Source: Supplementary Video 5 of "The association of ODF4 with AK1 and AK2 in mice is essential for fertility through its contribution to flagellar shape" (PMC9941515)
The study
The authors delete the mouse gene Odf4, which encodes a protein of the outer dense fibers of the sperm flagellum, and compare sperm from Odf4-/- and Odf4+/+ males for flagellar shape, movement and energy use.

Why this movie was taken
It belongs to a demembranation assay, in which sperm are filmed before treatment, after 0.1% Triton X-100 (which disrupts the plasma and mitochondrial membranes but leaves the axoneme), and after ATP is supplied. This movie is the control genotype, Odf4+/+, before Triton X-100. Sperm were allowed to swim in TYH medium in a CO2 incubator for 90 min before the detergent step. Single panel, transmitted light, greyscale, no fluorescent marker; each sperm has a head and a long flagellum (midpiece, then principal piece). The paper describes a Leica DMi8 microscope with x20 or x40 objectives; which objective and camera speed apply here is not stated. No clock or scale bar is visible in the frames seen; a sperm head is about 7 µm long.

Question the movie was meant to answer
What shape are the flagella of untreated control sperm, and how, if at all, do these sperm move?

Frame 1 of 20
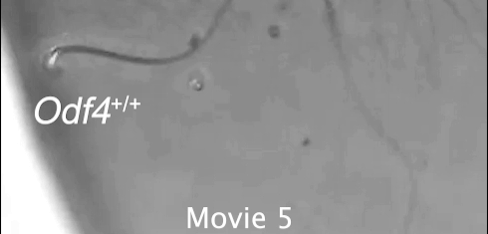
A mouse sperm is a cell built around one motor, the flagellum. Its axoneme carries dynein arms that hydrolyse ATP to slide neighbouring microtubule doublets, and regulated, alternating sliding becomes a travelling bend. Outer dense fibers, the structures to which ODF4 belongs, run alongside the doublets, stiffening the tail and helping set its shape. Mitochondria wrap the midpiece, while in mouse sperm glycolysis in the principal piece supplies much of the ATP. Triton X-100 will later strip the plasma and mitochondrial membranes, so that adding ATP tests whether the axoneme itself can work. These untreated Odf4+/+ cells give the intact baseline.

The best-focused sperm holds its flagellum in a smooth, shallow S with no sharp hairpin: the thick proximal part leaves the head, curves gently one way, then the other, and continues out of view. A small lump sits on the tail about six head lengths out, well beyond a midpiece of about 20 µm. Retained cytoplasmic droplets in mice lie most often on the midpiece or at its junction with the principal piece, though they can sit elsewhere (PMC3796460), so attached debris is the likelier reading. Another long, gently curved flagellum and several fainter ones lie out of focus, so their shapes are less certain. The S could be a bend caught mid-beat or a resting curvature; a single frame cannot establish motility.

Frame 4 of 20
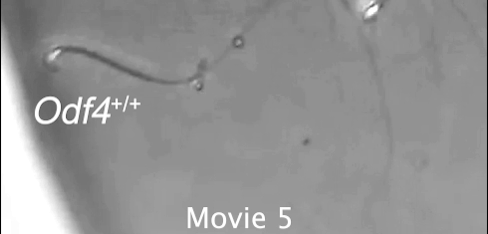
The control sperm's flagellum is actively beating, so the opening S was one phase of a beat and not a fixed curvature. The tail next to the head first arches to one side, then bends the opposite way with a counter-bend farther out, then returns to the first side in a deeper S than at the start. Reversal to both sides implies that dynein activity is switching between opposing sets of doublets, fuelled by the cell's own ATP. The midpiece takes part, curving smoothly both ways without a hairpin.

The head rocks but barely advances, so this cell is probably stuck at its head, its thrust spent on swinging the tail. The lump rides with the flagellum at about the same distance from the head, so it is attached, though droplet or debris remains open. A loose particle shifts while others stay put, probably carried by flow from beating tails. Neighbouring flagella also change position, and another sperm's head comes into view. Without known frame timing, beat frequency cannot be read.

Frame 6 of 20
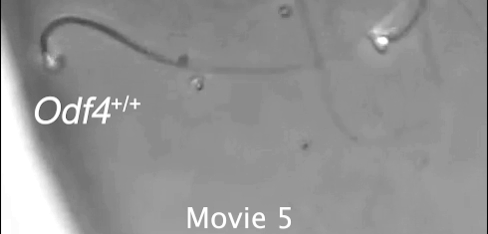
The control sperm is now passing a bend down its flagellum, which shows directly that its axoneme propagates a wave. The counter-bend that curved the tail just before the lump moves past it and then flattens out along the thinner distal tail, while the bend beside the head deepens into a rounded hook. Dynein-driven sliding is therefore probably building one bend at the base while the opposite bend travels tipward. The stiff proximal tail bends strongly yet smoothly, with no hairpin. The head pivots in place, still consistent with tethering.

The lump swings with the tail, away from a stationary particle beneath it, but it no longer sits at the same place along the shaft: it is now roughly seven apparent head lengths from the head, against about six at the start. It may therefore be slipping tipward, as expected of loosely held debris pushed by passing bends, although a tilted tail would also change the apparent distance. The second sperm's head swings sideways and its proximal tail comes into view curved, so it too is moving.

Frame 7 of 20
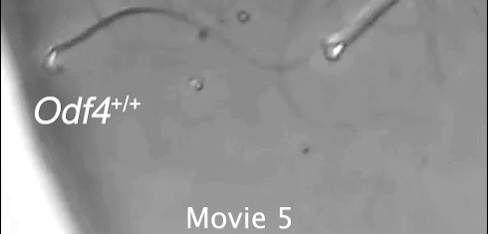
The control sperm's flagellum is carrying its bend tipward. The hook that curled beside the head opens, and its arch now crests well along the thick part of the tail, while an opposite bend sits beyond the lump on the thin distal tail. The segment next to the head is nearly straight, with perhaps a slight reverse curve, so dynein activity there has probably begun to switch sides and start the next bend. The stiff proximal tail straightens as smoothly as it bent, so the hook was a beat phase. The head turns but stays put, which strengthens the case for tethering.

The second sperm's head shifts about two head lengths toward the first cell as its curved proximal tail straightens, a sideways swing with perhaps some advance; its tail mostly lies out of view. A loose particle between the cells drifts the same way while one beneath the tethered tail stays fixed, consistent with fluid stirred by beating tails, although background flow could contribute.

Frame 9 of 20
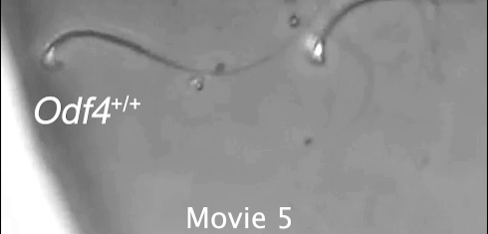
The control sperm keeps generating fresh bends at its base. The reverse curve just beginning beside the head grew into a full opposite bend of the thick proximal tail, so the dynein switch I suspected did occur. That bend has since travelled to the lump, while a new arch on the original side forms close to the head. The cell has come back to just short of its earlier phase, so nearly one cycle has passed, assuming none was missed between samples. Both bends are smooth, and the head pivots in place, as if still tethered.

The second sperm's head swings to one side and back as its proximal tail straightens and curves again, a yaw driven by beating, with less than a head length of net advance. Faint flagella behind it also change curvature. The loose particle now drifts away from the tethered head, opposite to before. That argues against steady background flow and fits local stirring, perhaps including fluid pushed tipward by the tethered tail.

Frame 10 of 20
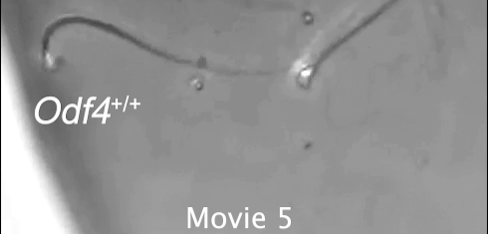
The control sperm's flagellum is repeating its beat: the new arch beside the head steepens into a rounded hook, while the opposite bend moves past the lump and flattens along the thin distal tail. This is close to the shape reached at frame 6, which supports a recurring cycle of about four sampled frames, provided no beats fell between samples. Dynein sliding on one side is probably still building the basal bend while the older bend travels tipward. The thick proximal tail again bends strongly without a hairpin, and the head pivots in place, still apparently tethered. With the tail in nearly the same pose as at frame 6, the lump lies more than half a head length farther along it, so tilt is a poor explanation and the lump is probably creeping tipward.

The second sperm's head moves about one head length, mostly away from its own tail, as its arched proximal flagellum straightens. Its tail is nearly straight, as it was at frame 7, yet the head lies about one and a half head lengths farther on, so some of this looks like net head-first advance on top of the yaw. The loose particle nearby drifts the other way while one below barely moves, again favouring local stirring.

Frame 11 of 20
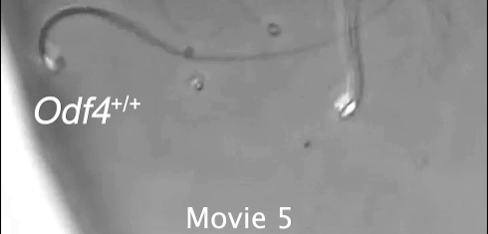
The control sperm is still building its basal bend while passing the older, opposite bend tipward. The hook beside the head broadens into a larger arch along the thick proximal tail, and the thin tail beyond the lump takes on a gentle opposite curve. The segment next to the head remains curved, whereas at frame 7 it had nearly straightened, so the four-frame cycle is only approximate. The deeper arch draws the lump headward again, while the head barely shifts, as expected of a tethered cell.

The second sperm's head swings about two head lengths sideways and forward, away from the first cell, as its proximal tail turns steeply and bends near the neck. Its head changes from a broader outline to a narrow bright profile, probably through rolling or tilting, though focus could contribute. Such a swing is larger than one beat's advance, so progress has to be judged over several beats: since frame 6 the head has moved about three head lengths away from where its tail enters view. The loose particle now moves toward the tethered sperm, again suggesting local stirring.

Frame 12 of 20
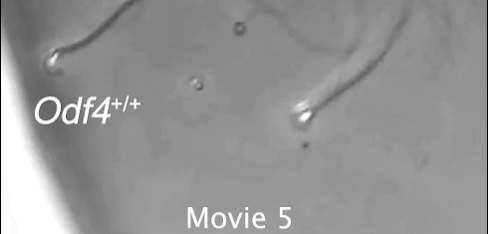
The tethered sperm has switched the direction of bending at its base. The large arch beside the head has left that segment, and the thick proximal tail now makes a short opposite curve near the neck, then runs steeply out of view. Dynein sliding there has probably passed to the opposing doublets while the older arch moves tipward, as at frame 7. The arch's crest and the lump are hidden, though a faint curved flagellum farther along may be this cell's distal tail re-entering the field. The head pivots in place, and the untreated tail again reverses smoothly.

The second sperm's head swings nearly two head lengths back toward the first cell, undoing much of its last sideways movement. Its steep proximal tail tilts over and the bend at its neck opens into a gentle curve. The pose is now close to that of frame 10, but the head lies about one and a half head lengths farther from the edge where the tail enters, so yaw is superimposed on forward progress. The loose particle keeps moving toward the tethered sperm while two others nearly stay put. It was last drawn in this way when the tethered base reversed at frame 7, so it probably rides flow driven by that tail.

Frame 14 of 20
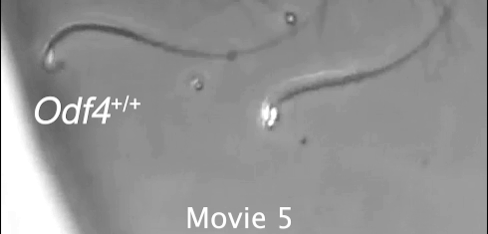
The tethered sperm completes the reversal begun at frame 12 and starts its next basal bend. The short opposite curve near the neck moves outward along the thick proximal tail as the base straightens; it then reaches the lump while a rounded arch forms beside the head on the original side. Dynein-driven sliding has probably switched back to the first set of doublets. This resembles frame 9, five sampled frames earlier, so four to five frames per cycle fits better than four, provided no beats were missed. The bends remain smooth and the head pivots in place. At frame 13 the tail repeats the opening S almost exactly, yet the lump sits more than a head length farther toward the tip, so it is sliding along the shaft and not fixed to one site.

The second sperm's head moves about one and a half head lengths toward the first cell, mostly late in the interval, as its flagellum swings down into a shallow S. Its changing bright bands suggest rolling or tilting. More of its tail has now followed it into view, so forward thrust probably contributes along with the swing. The loose particle first darts away from the tethered head, then drifts toward that cell's distal tail, again fitting local stirring.

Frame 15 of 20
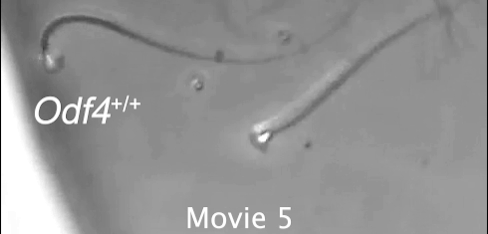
The tethered sperm is passing its older bend tipward while building the next one at its base. The arch beside the head steepens toward a hook, drawing the lump back toward the head, and the opposite bend moves beyond the lump onto the thin distal tail. Dynein-driven sliding probably still favours one side near the neck. The cell reached a similar phase at frame 10, so this cycle again took about five sampled frames, with the same caution about missed beats. The thick tail shows no hairpin and the head barely moves.

The second sperm reverses its basal curvature: the arch near the neck becomes a slight opposite curve and the proximal tail nearly straightens. Its head moves about one head length, both sideways and forward, while its bright bands merge into one spot, consistent with rolling or tilting. Yaw and thrust cannot be separated within this step, but at frame 10 the tail was similarly straight and the head has since gained about three head lengths, with much more of the tail now in view. The cell is therefore swimming head-first. A small particle beside that head shifts slightly away, probably displaced by its swing.

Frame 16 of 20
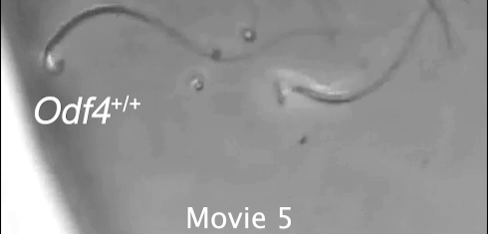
The second sperm is moving a bend down its flagellum. The slight opposite curve it had begun near the neck is now a deeper, smooth bend farther along the thick proximal tail, and a small reverse curve is starting behind the head. Dynein activity at its base has probably begun switching sides again, so wave propagation is not limited to the tethered cell. Its head swings about two head lengths sideways, toward the tethered tail and back from its course, undoing frame 15's forward shift. In other work, free mouse sperm interleave forward and retrograde steps within each beat while still progressing (PMC4354980), so one backward step does not contradict this cell's net advance. The head now appears as a narrow dark profile, consistent with rolling onto its edge.

The tethered sperm's hook opens as its crest travels outward, much as at frame 7. The bend around the lump tightens, however, and the thin distal tail flattens into a gentle third curve, so the distal shape varies between cycles or part of the beat went unsampled. The loose particle is drawn toward the tethered head while the one below stays fixed, consistent with local stirring.

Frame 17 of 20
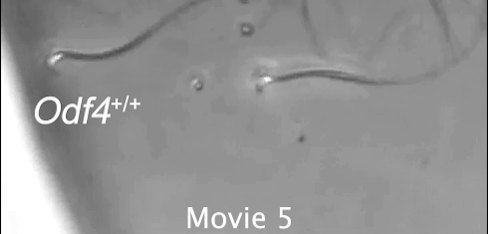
The tethered sperm again reverses bending at its base, five sampled frames after the same reversal at frame 12, which supports the approximate five-frame cycle if no beats were missed. The large arch has left the proximal tail, which now makes a smooth opposite curve near the neck before rising out of view. Dynein activity there has probably shifted to the opposing doublets. A dark spot at the field edge lies about the right distance along the tail to be the lump, but is not certain to be it.

The second sperm turns the small reverse curve behind its head into a shallow arch along the thick tail, while its older opposite bend moves onto the thinner distal part, confirming tipward propagation. Its head shifts by less than a head length, mostly forward. Some thrust is possible, but opening of the proximal bend would also push the head outward. The head's narrow profile breaks into bright and dark patches, consistent with further rolling.

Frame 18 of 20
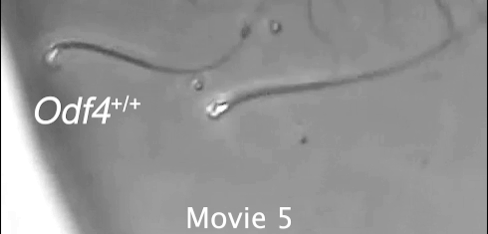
The tethered sperm has switched its base back to the original side: a smooth arch now leaves the head, while the opposite bend seen near the neck has moved tipward to just before the lump. Dynein-driven sliding near the neck has probably returned to the first doublet set. This matches frame 14 four sampled frames on, so the cycle is best put at four to five frames, with the usual caution about missed beats. The head stays put.

The second sperm's head moves about two head lengths, mostly forward, away from its own tail, and partly sideways. Its proximal bend is shallow and the opposite bend flattens along the thin tail. This more than recovers the ground lost at frame 16. Straightening pushes the head outward, but the thick part of the tail shifts forward as well, as expected if propagated bends are thrusting the whole cell onward. The head regains a broad bright outline, consistent with rolling. The loose particle moves away from the tethered head while the lower one stays fixed, again fitting local stirring.

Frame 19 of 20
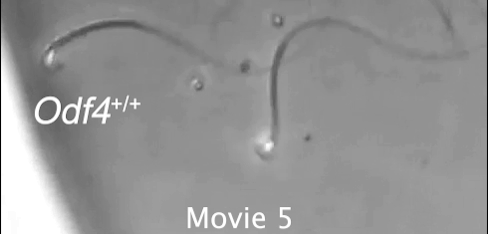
The second sperm throws its flagellum into its deepest recent bend: the thick proximal tail, nearly straight a frame ago, turns through roughly a right angle into a rounded arch, with a shallow opposite curve on the thinner distal part. The bend is sharp but smooth, so the stiff control tail flexes strongly without a hairpin, probably because dynein-driven sliding is concentrated on one side of the axoneme. The head swings about two and a half head lengths, mostly across the cell's overall course. It gives back little of the ground gained at frame 18, so the net advance survives this large yaw. Its broad outline shrinks to a bright spot with a blurred halo, consistent with rolling or tilting out of focus.

The tethered sperm enlarges its basal arch, whose crest moves outward, while the opposite bend travels from just before the lump to around it, another tipward wave. Its head only pivots. Its faint distal tail crosses the second sperm's proximal tail, probably at a different depth.

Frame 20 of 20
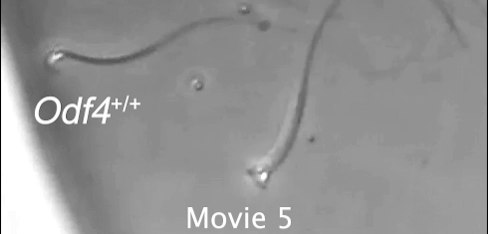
Both control sperm reverse their basal bend in this interval, so dynein activity near each neck has probably shifted to the opposing doublets while the older bends move tipward. In the tethered cell, a shallow opposite curve replaces the arch beside the head, and the arch now crests near the lump. Similar reversals came at frames 12 and 17, so this one, only three sampled frames later, weakens my four-to-five-frame cycle: the beat varies, or sampling misses parts of it. The lump now lies about eight and a half head lengths along the tail, having slid roughly two and a half toward the tip since frame 1.

The second sperm's deep arch opens and moves out of view as a gentle opposite curve forms behind its head. The head moves just over one head length, mostly forward, as expected from straightening with some thrust; its mottled outline suggests rolling.

Across these frames, the intact Odf4+/+ flagella bend smoothly to both sides without a hairpin and propagate waves. The second cell swims head-first, ending about eight head lengths from where it entered with its tail still trailing, while the first appears tethered.

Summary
Each flagellum is driven by dynein arms that slide neighbouring microtubule doublets. Alternating this sliding between opposing doublet sets produces bends, while the outer dense fibers stiffen the shaft. Times are sampled frame numbers, since no clock is visible.

The tethered sperm's flagellum, a shallow S at frame 1, reversed at its base by frame 3 and passed a bend tipward by frame 6. Basal hooks recurred at frames 6, 10 and 15 and base reversals at 3, 7, 12, 17 and 20, so a beat took three to five frames, on average just over four, if none was missed. Its head only pivoted. A loose particle beside it moved to and fro in step with the basal bend, so this tail probably stirs the fluid.

The second sperm came into view by frame 4. Its tail passed bends tipward at frames 16–17 and curved deeply at frame 19, while its head swung by up to two and a half head lengths and probably rolled. It still gained ground: its head ended about eight head lengths from where it entered, with the tail trailing, roughly a third of the zigzag path it covered.

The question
Untreated Odf4+/+ flagella are smooth, flexible shafts with alternating shallow and deep bends. None of the clearly seen tails shows a fixed hairpin: even the rounded hooks at frames 6, 10, 15 and 19 open again. The sperm move by propagated beating, shown by frames 4–7, 9–10 and 14–20, and the free cell swims head-first. This agrees with the paper's supplement, which scores these untreated controls as straight and forward-moving, against hairpin and backward for the knockout.

The movie answers clearly for proximal shape, motility and direction of swimming, but from few cells. Distal tails fade or leave view, only two cells are well seen, and one appears tethered. Speed and beat frequency cannot be measured without the frame rate. If one beat spans about four frames, the roughly 7 Hz reported for tethered mouse sperm (PMC8159377) would need filming near 30 frames per second, which is a guess. ODF4's role and the later Triton and ATP responses are not tested here.

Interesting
The tethered tail's basal bends are asymmetric: next to the head it turns through about 70–80 degrees in the hooks (frames 6, 10, 15), but only about 10–30 degrees the other way (3, 7, 12, 17, 20). The beats starting near frames 2 and 18 lacked a sampled deep hook, so depth also varies. This could reflect hyperactivation-like, calcium-dependent beating after incubation, or an effect of tethering. Confidence is good for the asymmetry, low for its cause. High-speed curvature tracking of free and tethered cells, with CatSper inhibition, would test this.

The second head's changing outline (frames 11, 16–18) suggests rolling, implying an out-of-plane beat. In other work, head brightness in mouse sperm peaks once per beat but also during abortive rolls (PMC4354980), so confidence is moderate. Three-dimensional holographic tracking could separate these.

A lump on the tethered tail slides tipward, from about six to eight and a half head lengths from the head. Matching poses show it best (frames 1 and 13, 3 and 20, 6 and 15). It lies well beyond the midpiece throughout, so loosely held debris pushed along by the bends is likelier than a retained cytoplasmic droplet, though a droplet being shed is possible. The sliding is fairly sure, the identity is not. Membrane and mitochondrial dyes with a calibrated scale would place it relative to the midpiece end.

